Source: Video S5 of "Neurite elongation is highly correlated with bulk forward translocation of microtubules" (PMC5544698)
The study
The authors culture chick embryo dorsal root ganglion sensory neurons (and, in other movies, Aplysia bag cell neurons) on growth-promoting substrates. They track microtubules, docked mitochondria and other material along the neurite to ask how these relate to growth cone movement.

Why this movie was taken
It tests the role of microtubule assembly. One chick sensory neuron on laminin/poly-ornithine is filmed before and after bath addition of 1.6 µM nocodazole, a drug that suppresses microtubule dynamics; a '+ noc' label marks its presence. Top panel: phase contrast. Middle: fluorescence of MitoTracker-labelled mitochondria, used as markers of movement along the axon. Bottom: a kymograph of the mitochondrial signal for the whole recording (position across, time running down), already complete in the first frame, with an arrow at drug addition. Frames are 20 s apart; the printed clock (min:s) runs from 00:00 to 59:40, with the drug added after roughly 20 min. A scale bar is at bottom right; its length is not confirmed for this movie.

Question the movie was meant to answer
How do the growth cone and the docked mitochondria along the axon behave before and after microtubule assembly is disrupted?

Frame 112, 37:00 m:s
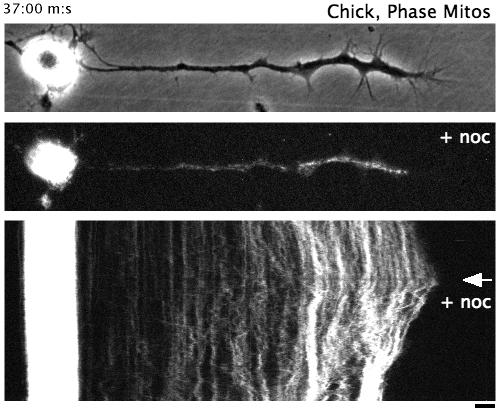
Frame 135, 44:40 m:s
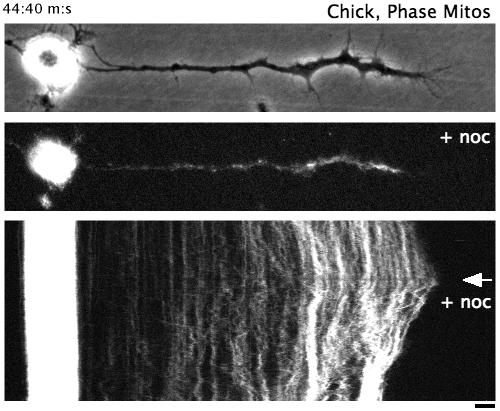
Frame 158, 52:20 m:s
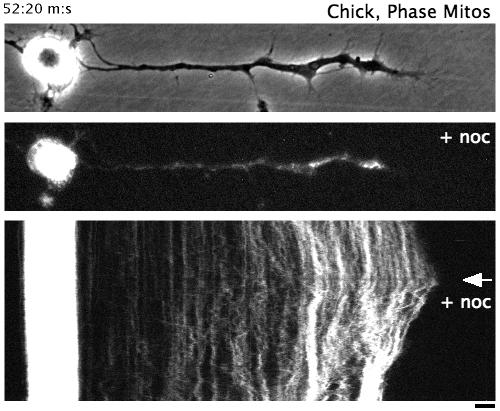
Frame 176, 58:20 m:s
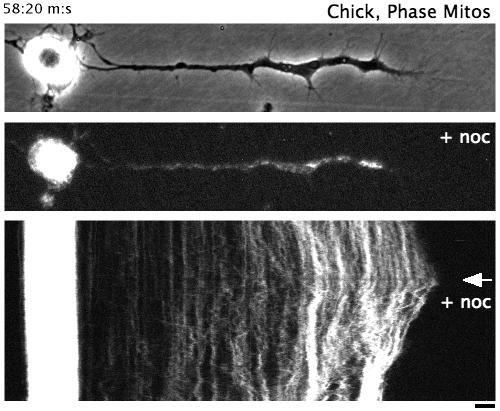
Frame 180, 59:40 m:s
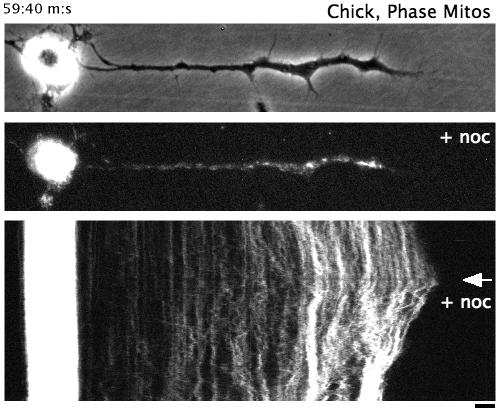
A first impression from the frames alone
Axonal material converges on the lower anchor from both directions late in nocodazole. Seen: the distal mitochondrial front moves toward the cell body until about 51:20. Mitochondria on the cell-body side of the lower protrusion later gather toward it, their kymograph tracks slant forward, and the shaft there thickens. The notes describe the two movements separately. Inference: opposite flows meeting at one place suggest a local contractile node, or an adhesion toward which neighbouring shaft is drawn. Simple loss of microtubule push at the tip would not by itself move proximal material forward. Continuing motor transport that stalls at the anchor is the main alternative.

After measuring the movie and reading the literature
Axon contents converge mid-shaft late in nocodazole
In the one filmed cell, late after a microtubule drug, contents of one stretch of the nerve fibre creep together from both sides, but they meet about 15 µm short of the side-protrusion that was taken as the anchor, and material at the fibre tip stops much farther away.

What cannot be tested comes first. There is one nocodazole recording of one cell, and no actin, myosin or adhesion label, so the cause is unknown. The paper's tension curve from other, towed neurons is below baseline by 30-33 min of drug, and this event runs about 28-40 min after drug. That argues against a general rise in contractility.

Two-way flow itself is seen, as one event in 1 of 1 cell. In frames 146-180 mitochondria at x=254-270 creep forward while those at x~294-302 move rearward, with intervals excluding zero. A strong convergence of this kind occurs at 0 of 122 earlier testable window-positions and at 1 of 8 in frames 145-178, though windows overlap and a weaker one appears by frames 109-142. Mitochondrial signal between rises 1.7-fold, unmatched by 557 other adequately bright windows, and the shaft widens by about 15-20%. A phase vacuole follows the rearward limb. Drift and straightening are too small to matter. The one untreated movie opened shows no interior sign change.

Limits are real. Signal there had dropped after the drug, so the end level is only about 1.3 times pre-drug; some of the gain is refilling. Neighbouring bins and tracks do not all fit, and parts of the velocity map are unreliable.

The stated location is wrong. The meeting point, x~277, lies about 15 µm on the cell-body side of the lower protrusion and roughly midway to another protrusion. At the large protrusion flow is near zero and signal flat; the distal front stalls about 34 µm beyond it. So one of the reader's two refutation criteria, that convergence does not coincide with the protrusion, is met. The other, isolated fast runs past still mitochondria, is not supported, but single mitochondria are not resolved.

I favour a local contraction between two attached protrusions, at 0.4. A swelling that collects organelles, stalled transport, or forward relaxation as tension falls remain open. A published-type actin wave travels far faster.

The paper reports distal retraction and a stationary proximal axon. Its Fig. 4 shows this cell but by its time arrow stops near 44 min, before most of the event. Fig. 5 models only one-directional rearward flow under the drug. The same group later described contractile convergence zones, with the primary one in the growth cone. What is left as new is a candidate second zone in the shaft, in one cell: a modest lead.

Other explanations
(1) Lower protrusion as the adhesive sink (first reader's version): 0.05-0.1. Against: flow ~0 and signal flat at the protrusion, rearward flow (away from it) just proximal, distal front stalled ~34 µm away.
(2) Motor transport slowing or stalling at a bulge: 0.2. For: single mitochondria are not resolved, track A hops, signal at x=254 does not fall. Against: shared slow slant, phase vacuole on the rearward limb.
(3) Stationary swelling or ruffle that collects organelles: 0.2. For: ruffles and vacuoles at x~285-300 from about frame 146 and widening; population tension is then low. Against: does not itself explain forward flow at x~254-262. A travelling actin wave is unlikely (2-3 µm/min in PMC5741660).
(4) Relaxation: as tension falls, material displaced rearward early in the drug flows back forward: 0.1. For: Fig. 4E decline, and signal at x=262-293 first falls then refills. Against: does not explain the simultaneous rearward limb or the overshoot above pre-drug.
(5) Strand zipping onto the shaft at frames 147-165, drift, focus: under 0.05 together; the strand lies distal to the protrusion, drift is <1 px and flow has opposite signs within 40 px. A phase focus change near frame 145 is noted.

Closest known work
Nearest: PMC11142150 (opened in passages; same group): contractile convergence zones draw bulk flow from both sides; in axon outgrowth the primary zone is in the growth cone and forces along the axon are taken as balanced. Same idea; new here is only a candidate zone within the shaft, late in nocodazole, in one cell.
PMC5544698 (opened; source): same cell, distal retraction and transient tension rise; no convergent flow described.
PMC6275320 (opened in passages): axons as active fluids with weaker contractile force along the shaft (0.6 nN versus 2 nN in the central domain); the passages read describe no local sink.
PMC5741660 (opened in passages): travelling actin waves, 2-3 µm/min, hippocampal neurons; differs in speed and in travelling.
PMC5660205 (abstract only): Drosophila axon diameter decreases on microtubule disruption; opposite sign to the local thickening here.

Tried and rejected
First kymograph was saturated by panel borders and rebuilt. Wide-window PIV placed the crossing near 285, narrower windows near 277. Automatic vacuole detection worked mainly at frames 162-172; earlier positions are by eye. PIV in frames 118-152 distally failed (low r) and is not used. First accumulation null was ruined by near-empty windows and was rerun with a brightness floor. Drift, straightening and the protrusion-centred sink were tested and rejected. Ten searches found no paper with shaft convergence under nocodazole; this covers open-access titles and abstracts only.

